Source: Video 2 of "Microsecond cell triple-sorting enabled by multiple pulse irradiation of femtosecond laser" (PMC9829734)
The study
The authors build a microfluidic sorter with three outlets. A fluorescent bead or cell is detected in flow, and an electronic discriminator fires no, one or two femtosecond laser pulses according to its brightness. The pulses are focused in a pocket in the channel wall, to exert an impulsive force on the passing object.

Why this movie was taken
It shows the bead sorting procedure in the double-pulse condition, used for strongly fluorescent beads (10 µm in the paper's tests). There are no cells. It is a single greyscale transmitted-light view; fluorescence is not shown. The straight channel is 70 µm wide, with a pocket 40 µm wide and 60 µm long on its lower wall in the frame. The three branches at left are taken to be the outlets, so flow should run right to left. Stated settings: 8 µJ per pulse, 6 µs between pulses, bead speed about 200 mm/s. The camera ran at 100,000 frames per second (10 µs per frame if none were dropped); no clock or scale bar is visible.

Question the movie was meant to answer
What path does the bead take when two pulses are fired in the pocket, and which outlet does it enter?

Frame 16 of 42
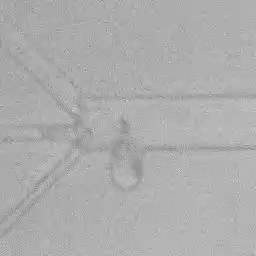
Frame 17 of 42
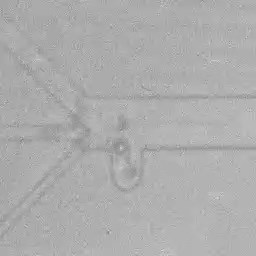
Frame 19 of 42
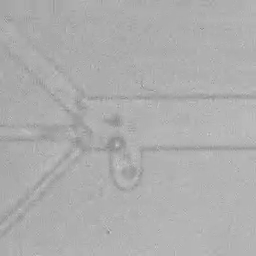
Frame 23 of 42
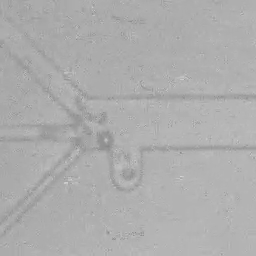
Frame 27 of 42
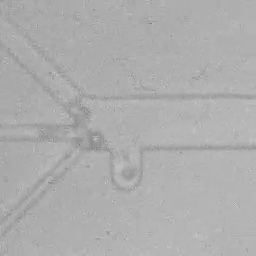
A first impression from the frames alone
Two pulses leave two long-lived bodies: one expelled, one retained. Seen: from frame 17 there is a dark ring with a bright centre at the mouth and a separate grey disc deep in the pocket; both persist, one leaving with the flow. According to the notes, the companion single-pulse bead movie retains a patch but shows no ring leaving, and the double-pulse cell movie shows a ring. Inference: each pulse may leave its own residual gas, with the expansion after the second pulse throwing one body out. If so, the ring is an optical record that a second pulse acted, even though the pulses are closer together than one frame. This rests on very few movies.

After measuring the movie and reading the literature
Laser shots leave lasting gas bubbles behind
In both filmed double-pulse shots (2 of 2) a gas bubble drifted out of the side pocket and squeezed into the waste outlet while another round body stayed behind, but the paper's own stills show a single pulse also expelling a body and double pulses leaving many, so the bubbles cannot be taken as a count of pulses.

First, the limits. The idea that each pulse leaves its own residue, so that a ring records the second pulse, needs residues counted after 0, 1, 2 and 3 pulses over many shots. That cannot be done here: there are two double-pulse shots and one informative single-pulse shot. The one figure that bears on it, Fig. 4A, points the other way.

The sorter drives objects sideways by firing femtosecond pulses in a side pocket. The observation itself holds. The pocket is unchanged until frame 14. From frame 17 a dark ring with a bright centre, about 23-26 µm across, sits at the mouth, drifts downstream, slows at the fork and stretches into a plug in channel 1, the waste outlet. A plain grey disc, about 20 µm across, settles deep in the pocket and does not fade to frame 42. Drift and noise are negligible. Two is an undercount, since smaller spots, one presumably the bead, go to channel 3.

The double-pulse cell movie repeats the pair, making 2 of 2: a ring leaves and becomes a long plug while a patch stays. The single-pulse bead movie leaves a disc and no ring. The single-pulse cell movie leaves nothing detectable but shows no visible pulse, so it is a weak negative.

That the ring is gas is well supported by its look and deformation. That the disc is gas is inferred: it is new and moves in two movies, but has no bright centre and is fixed in the single-pulse movie.

Against one residue per pulse: in Fig. 4A one pulse leaves a body beside the bead and another in the pocket; Figs 3A and 4B show many bubbles after two. Fig. 3A does label a deep bubble after pulse one, which suits part of the idea. The nearest work, PMC9643501, finds femtosecond gas bubbles randomly placed, often split, lasting milliseconds to seconds; PMC9492780 finds later pulses acting on earlier fragments.

The paper already names the bubbles. It calls their lifetime 'μs order' in Results and 'hundreds of μs' in Discussion, and says they pass without disturbing. The movies fit at least hundreds of microseconds. The plug in the waste outlet is the only addition, and its effect on sorting is untested.

On time: the bead moves 3.83 px per frame, which at the stated 200 mm/s means about 26 µs per frame, not 10.

Verdict: real, ordinary and already in the source; the pulse-counting idea is not supported.

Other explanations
(1) Collapse, or the second pulse breaking up the first bubble, gives a variable number of fragments, one of which is near the mouth: about 0.6 as the account of the count. For: Figs 3A, 4A, 4B; fragments at near-random positions; later pulses acting on earlier fragments. Against: one large ring and one disc in both double-pulse movies (only two shots). (2) Two pulses deposit more energy, so more gas and stronger expulsion, without one bubble per pulse: about 0.3; fits 2 of 2 against 0 of 2, not separable from (1). (3) One residue per pulse: about 0.08. (4) Disc is laser damage, debris or a stuck bead: up to 0.2. A grey mark sits at the pocket mouth before the shot and the Video 1 disc does not move; against, the disc is new, larger than the bead (15 against about 8 px) and moves in Videos 2 and 4. (5) Compression artefact or drift: rejected, except that onset in frames 15-16 is smeared. (6) Ring is the bead: rejected by size, bright centre and deformation.

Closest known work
Nearest: PMC9643501 (opened at passages): gas bubbles after single femtosecond pulses in buffers and culture media; cavitation lasts about 10 µs, gas bubbles last milliseconds or more (mean 133-167 ms in PBS media, 2 s in DMEM), appear at near-random positions, often split into fragments, and their number rises with energy. Same phenomenon without pocket, sorter or pulse pairs; argues against one bubble per pulse. PMC9829734 (source, opened): same device and bubbles, called dissolved-air bubbles; not counted per pulse. PMC9492780 (opened at passages): persisting fragments after single and successive femtosecond pulses; more pulses give more bubbles; energies up to about 800 µJ in a free pool. PMC4263672 (opened at passages): femtosecond pulses separated in space and time; third pulse meets only persistent gas bubbles; no microchannel outlet. PMC9117265 (opened at passages): spark-bubble sorter using buffer flow to sweep away electrolytic microbubbles; different gas source. What is left as new: only that the expelled bubble enters waste channel 1 as a plug (2 of 2 double-pulse shots), a device detail.

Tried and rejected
Camera drift (0.08 px or less in all movies), noise, and bead identity for the ring. Upstream placement of the disc as a sign of the first pulse: withdrawn, because the offset from the pocket midline is about 8 px in Video 1, 3-5 px in Video 4 but within about 2 px in this movie. Video 3 as a clean single-pulse negative: pocket change is under 5 grey levels against about 24 for the Video 1 disc, but no pulse is visible, so it is weak. Gas conservation from plug volume: not done, channel depth not available. Timing the two pulses: impossible, they are closer than one frame and frames 15-16 are smeared. Disc fading: none in Video 1 (about 75 frames), 2 or 4. Size of the Fig. 4A bodies was judged by eye only, and a second bead or debris there is not excluded.

